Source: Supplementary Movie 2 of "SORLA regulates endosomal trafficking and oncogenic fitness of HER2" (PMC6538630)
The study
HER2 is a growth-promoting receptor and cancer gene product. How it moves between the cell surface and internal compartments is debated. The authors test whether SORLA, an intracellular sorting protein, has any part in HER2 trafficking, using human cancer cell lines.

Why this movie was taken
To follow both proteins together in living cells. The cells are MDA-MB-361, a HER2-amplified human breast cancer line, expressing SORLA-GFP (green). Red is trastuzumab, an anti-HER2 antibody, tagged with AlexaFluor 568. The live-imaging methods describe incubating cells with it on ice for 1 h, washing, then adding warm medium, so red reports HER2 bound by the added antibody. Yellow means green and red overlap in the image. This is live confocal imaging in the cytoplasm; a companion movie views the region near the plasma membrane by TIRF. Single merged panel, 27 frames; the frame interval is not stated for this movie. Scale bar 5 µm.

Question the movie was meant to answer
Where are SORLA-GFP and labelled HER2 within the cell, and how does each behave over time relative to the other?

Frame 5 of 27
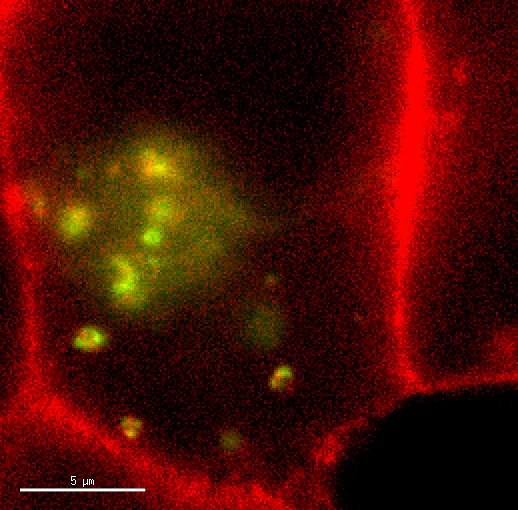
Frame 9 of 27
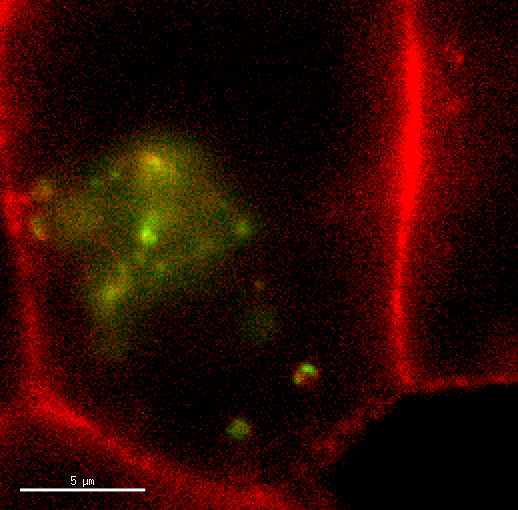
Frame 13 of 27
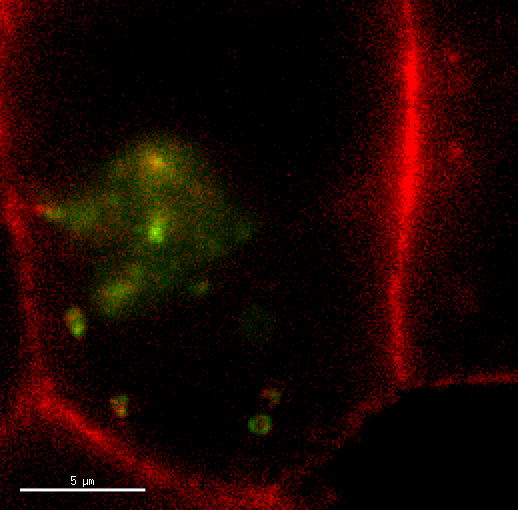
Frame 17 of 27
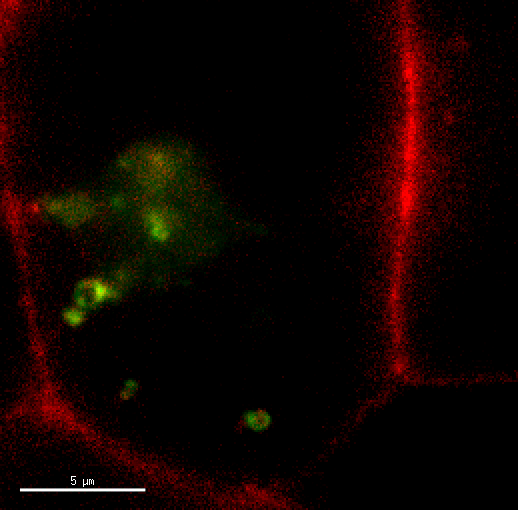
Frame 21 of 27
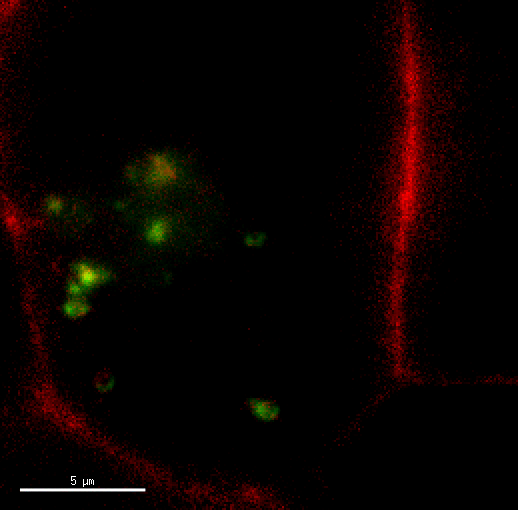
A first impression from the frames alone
SORLA and HER2 repeatedly occupy opposite parts of one carrier. Seen: separate SORLA-rich and HER2-rich patches occur on several carriers in several places, including when they barely move, such as the lower-left ring in frames 19-20. The SORLA-rich side is not always in front. Inference: membrane subdomains that sort the two proteins would explain this better than delay between channels. Known: endosomes have retrieval and degradative subdomains. This qualifies simple colocalisation, as the two can share a carrier without sharing membrane patches.

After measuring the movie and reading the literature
SORLA and HER2 sit opposite on one ring
In one living breast cancer cell, one of four followed compartments carried the sorting protein SORLA and antibody-labelled HER2 on opposite sides of its rim for four frames, while the other three mostly showed partial overlap.

HER2 taken into the cell can be returned to the surface or destroyed, and SORLA is proposed to favour return. The movie was shown as evidence that the two travel together. The question here is whether, within one carrier, they occupy opposite parts.

On one of four followed carriers they do. In frames 18-21 the lower-left ring has a SORLA-GFP crescent on one side and labelled HER2 on the other. Rim profiles are anti-correlated in all four frames, and none of 300 simulations with noise and clipping reached this, whether HER2 followed SORLA or was uniform. This is one ring in one cell, when red is faint and heavily clipped.

The wider statement does not hold as written. Only 9 of 60 measurements have a negative correlation between the channels. The correlation is lower than an identical distribution should give in 56 of 60, against 7 of 24 for a nearly stationary control spot, which suggests uneven sharing. But that control also has an offset above noise in 15 of 24 frames, registration references disagree by 1-2 px, and three carriers share a direction of offset. Their small offsets are therefore not secure.

A constant delay between channels is unlikely: over 51 steps the offset does not follow motion. On the ring itself red lies partly ahead of the next step in frames 19-20, which a delay would also give, but a delay large enough would have produced far larger offsets on the fast carriers. Jitter within a frame is not tested. One fixed-cell inset in the paper's Fig. 1d shows a similar split, by eye and in a three-colour overlay; the text calls it co-localisation.

The cause is untested. Retrieval and degradative patches on individual endosomes are known, as is restriction of retrieval machinery to a subdomain. Lateral subdomains would fit the ring. In two other carriers HER2 seems to fill the interior, as intralumenal vesicles would give, a known fate of ErbB2 under other conditions. Elongated bodies could be two docked vesicles. The companion movie goes against general separation, with mostly coincident spots.

I conclude that opposite placement is real on one ring, that uneven sharing elsewhere is probable but confounded, and that subdomains are the leading, unproven account. What is new beyond Fig. 1d is only that the arrangement persists in a living cell for four frames. Direct SORLA-HER2 binding need not mean that most of both pools share a patch. Simultaneous two-colour imaging with VPS35, HRS and an unrelated membrane protein would decide.

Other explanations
Shares are for the main cause over the carriers; with lateral subdomains (45%) they sum to 100%.
1. HER2 in the lumen or on intralumenal vesicles, SORLA on the limiting membrane, 20%. For: red seems to fill A and the centre of B in frame 13; JIMT-1 inset with a HER2 core beside SORLA-GFP/VPS35. Against: ring C has red on the opposite rim; radial profiles did not separate the channels in general.
2. Two docked vesicles below resolution, 17%. For: B frames 23-26 and lobed D. Against: C looks like one closed ring. Not testable here.
3. Chromatic misregistration, 10%. For: references disagree by about 1-2 px, the control spot has offsets in 15 of 24 frames, and A, C and D share a direction. Against: C reaches 5-6 px, and B changes direction.
4. Delay between channels, 8%. For: C frames 19-20 as above; many carriers correlate better after a shift of several pixels. Against: the 51-step regression. A direct shift test on C 18-21 was computed but its printed output was cut off, so it is not used; jitter within a frame is not tested.
5. Clipping and low counts alone: sharpen the split, but cannot give it in simulation.

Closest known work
NEAREST: PMC6538630 (source, opened in part): same proteins and cell line, and its Fig. 1d inset already displays the separation in fixed cells, called co-localisation. Left as new: the same arrangement in a living cell, measured round one rim, held for four frames.
PMC7892347 (opened): SorLA binds HER2 and HER3 directly, more strongly at low pH; complexes in Rab4 endosomes. Reports co-localisation, the opposite emphasis.
PMC4786876 (opened): SNX27 restricted by FAM21 to a subdomain of EEA1 endosomes; same kind, other proteins.
PMC9642905 (opened): degradative and recycling microdomains on individual endosomes; same kind, not SORLA or HER2.
PMC4194043 (opened): review; ErbB2 sorted to intralumenal vesicles after Hsp90 inhibition; supports the lumen rival.
PMC8732349 (opened): anti-SorLA antibody; no subdomain result in passages read.
PMC2577128 (abstract only): recycling proteins stay on the perimeter, degradative cargo enters intralumenal vesicles.

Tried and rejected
Radial profiles for lumenal HER2: channels too similar in most frames. Static haze as registration reference: too weak, 1 of 9 offsets above noise. Perinuclear cross-correlation gave 0 to -2 px in x and -1 in y, against +0.5 and -0.9 from the static spot, so registration is uncertain by 1-2 px; repeating all counts under the other correction was not done. Movie 1 pair tracking and figure time labels not used.

